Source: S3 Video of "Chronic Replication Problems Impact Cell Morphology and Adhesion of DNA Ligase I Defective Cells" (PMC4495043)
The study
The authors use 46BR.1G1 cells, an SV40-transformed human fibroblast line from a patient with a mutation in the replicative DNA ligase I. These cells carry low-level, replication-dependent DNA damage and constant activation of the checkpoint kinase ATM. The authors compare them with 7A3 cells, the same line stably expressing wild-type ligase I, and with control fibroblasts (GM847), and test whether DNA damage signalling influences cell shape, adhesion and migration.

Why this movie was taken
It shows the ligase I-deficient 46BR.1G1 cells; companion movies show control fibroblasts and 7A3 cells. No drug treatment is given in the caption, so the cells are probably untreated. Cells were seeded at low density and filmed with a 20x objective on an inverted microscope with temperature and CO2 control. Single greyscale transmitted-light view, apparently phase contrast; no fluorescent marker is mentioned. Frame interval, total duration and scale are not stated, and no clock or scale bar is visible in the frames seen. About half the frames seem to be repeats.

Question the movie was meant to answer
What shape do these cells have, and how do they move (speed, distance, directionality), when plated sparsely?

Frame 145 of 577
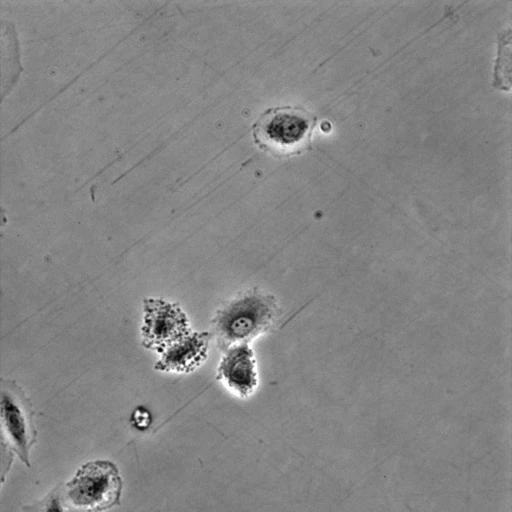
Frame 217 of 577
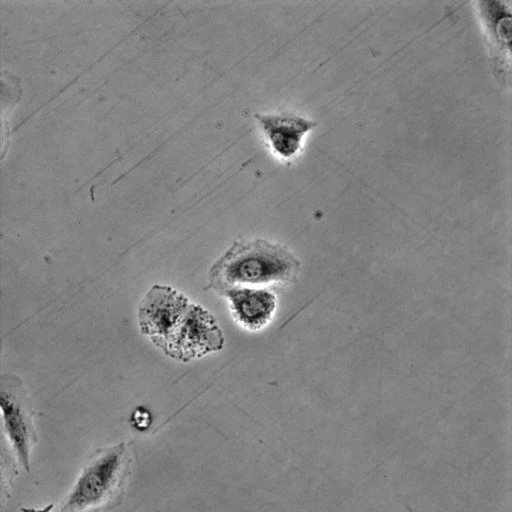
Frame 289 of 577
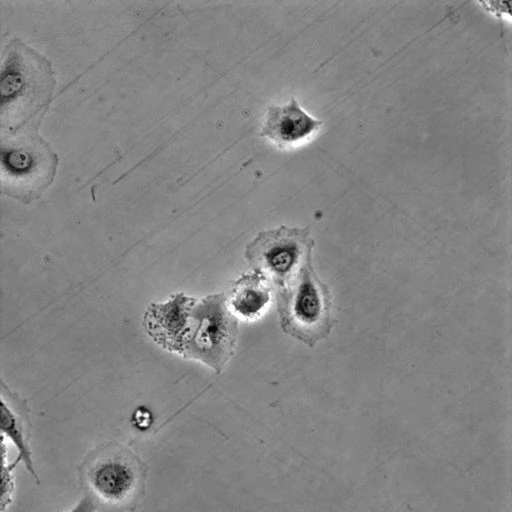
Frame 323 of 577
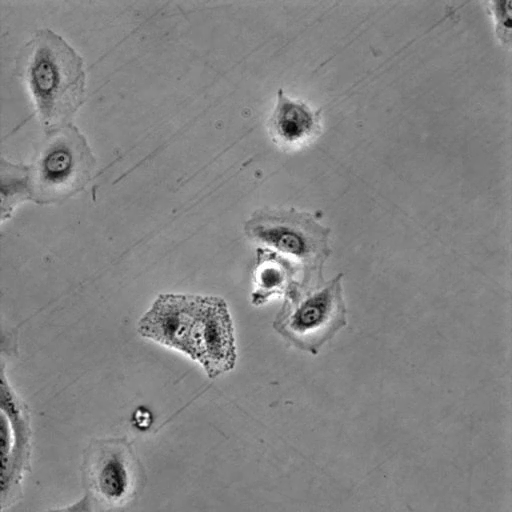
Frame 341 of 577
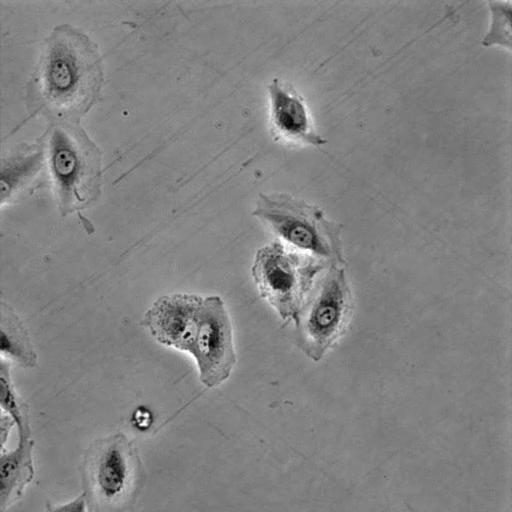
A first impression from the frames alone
Sisters stay joined for about 300 frames, open a hole between them and remain tethered: possible delayed abscission or late cytofission. Frames: after division near 130 the two bodies close into one nearly continuous outline, with both nuclei close to the shared boundary and only an intermittent seam. Near 428-439 a bright slit becomes a hole with bridges at both ends. The cells part by 463 but keep a dark, knotted tether until about 511 and a thread at 517. The sisters born near 260 are apart by about 363, and those born near 521 separate within tens of frames. Inference: simple adhesion fits best, because speckling respects the boundary. However, a persistent intercellular bridge, or partial refusion followed by traction-driven splitting, would also fit. Unresolved replication intermediates could delay abscission through Aurora B signalling, a link the notes do not consider.

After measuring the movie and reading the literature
Sister cells stick together, then pull apart
Two daughter cells that looked merged for about a day were most likely two separate cells pressed side by side, because the texture of each changed independently for part of that time, and the strand that joined them later snapped and re-formed like an ordinary cell contact.

Is this pair one failed division, or two cells touching? No midbody, DNA or cytoplasmic-exchange marker exists here, so the time of abscission cannot be tested. The sequence the first reader described is real, in one pair. A broad granular cell divides at frames 126-134. Its daughters lie under one outline until a slit appears between the nuclei at 414 and becomes a hole by 436-441. They then pull apart, with strands between them until about 517-522. No frames are repeated. S2 Fig implies about 5 minutes per frame, so the joined stage lasted about a day.

The best evidence about what joined them is the cells' own texture. Cells in this movie switch between a speckled and a smooth state. When the mother was cut into halves along four axes, both halves switched together (r 0.88-0.96, never opposed). The sisters correlated less (r 0.60) and were frankly opposed in 26 of 281 frames, in four runs between 161 and 346; in three the same sister was smooth, in one the other. By eye the change stops at a thin seam, though a measured profile across it was noisy. This speaks against one shared cytoplasm during those runs. It does not exclude a narrow bridge that passes little material, and it says nothing about 347-414.

The tether is not a lasting bridge. A central strand at 444-449 breaks at 450-451. The margins touch again, and from 458 a different margin is drawn out into the later tether. This vanishes at 504-505. A new process grows from the lower sister, touches at 509-510 and withdraws by 516. Two similar strands join cells that are not sisters. Sister contact or strands of about 65-120 frames occur in the ligase-corrected and control lines, in 3 of 5 pairs. None matched this pair's length. Another pair here is in contact whenever sampled from 1 to 254, and S1 Fig shows this line in compact islands. Ordinary adhesion followed by retraction would explain all of this.

The proposed link, replication stress delaying abscission through Aurora B, is established biology, but nothing here requires it.

Two by-products are few or single events. Neither sister divided again within about 37 hours, while the two cells born at 260 cycled in about 22. One neighbour rounded at about 297 without yielding two daughters and later showed two nuclei. Neither establishes a ligase I effect.

The source paper does not describe the pair. I judge it a confirmed but ordinary observation. The first reader's preferred explanation, adhesion, fits best; delayed abscission and cytofission are unsupported. A midbody marker and photoactivated GFP would settle what remains.

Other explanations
1. Abscission delayed for about 24 h, with the 444-517 tether being the original bridge: about 3%. For: sisters, a thin dark knotted strand, a replication-stressed line. Against: the strand breaks and is replaced from another margin, is absent in 504-505 and re-forms; no chromatin thread or midbody marker can be seen.
2. A hidden thin midbody bridge lasting longer than usual, cut at an unknown time while the cells were pressed together: about 8%. Compatible with independent textures. Phase contrast cannot see it under the overlapped seam. The dark blobs at 451-471 could be a midbody remnant or retraction debris; no test here separates them.
3. Furrow regression or refusion into one binucleate cell, then cytofission: about 3%. For: a smooth common outline, nuclei close together, a hole opening between them, no opposed textures scored in 347-414. Against: recurrent seam, seen by eye to 378, and four runs of opposed texture between 161 and 346.
4. Imaging artefact (focus, repeated or spliced frames): below 1%. No duplicates, neighbouring cells stay in focus, and the two sisters differ within the same frame.

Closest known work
Nearest opened for the strands: PMC13237313 (opened in part), review; thin intercellular strands form by protrusion or by 'cell dislodgement', i.e. cells in contact moving apart. Same: strands drawn out on separation (458-499) and by an outgrowing process (506-510). Differs: no cytoplasmic continuity was tested here. What is left as new: only the length of contact in one pair, about a day.
- PMC12217976 (opened in part), nearest for the proposed mechanism: replication stress (aphidicolin) activates the abscission checkpoint through BLM, RPA, ATR-CHK1 and Aurora B; persistent activation can end in furrow regression and binucleation. Differs: they score abscission with tubulin and H2B markers; this movie cannot.
- PMC4495043 (opened): same movie. Altered cadherins and plate adhesion; sister pairs not discussed.
- PMC8699595 (abstract only): review of the chromatin-bridge abscission checkpoint; also names replication stress as a trigger.
- PMC5823655 (abstract only): human fibroblasts whose abscission is delayed without adhesion can be cut by tension. Same: traction separating sisters. Differs: those cells had been non-adherent.
- PMC5702049 (abstract only): about 70% of sisters in intestinal organoids remain neighbours after cytokinesis. Same: lasting contact can follow normal division. Differs: epithelium in 3D.
- PMC10020546 (abstract only): ligase I-deficient cells, replication-fork proteins; its abstract does not mention cytokinesis.

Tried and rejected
A speckle-density profile across hand-drawn seams: the first version used wrong crop coordinates and was discarded. The corrected version gives only a modest step (e.g. frames 310 and 343), noisy because the smooth side includes nucleus, nucleoli and cell edge; it does not confirm a sharp boundary, which therefore rests on inspection by eye. Unsmoothed half-cell densities gave a weaker contrast with the mother (r 0.52 against 0.76; 90th percentile of |difference| 9.4 against 7.4, medians equal at 2.7-2.8). The 7-frame mean with a tighter mask is reported; it was chosen after seeing a check, its thresholds were set by hand, and nuclear positions were hand-keyed. The control is a single pre-mitotic cell watched for 112 frames against 281. One mother axis (90 degrees) showed |difference| >6 in 10.7% of frames but never an opposed state. Automatic bright-blob detection of mitoses mixed dying and dividing cells and missed several divisions, so divisions were read by eye and no rates are given. Literature searches in checks returned little that was close.

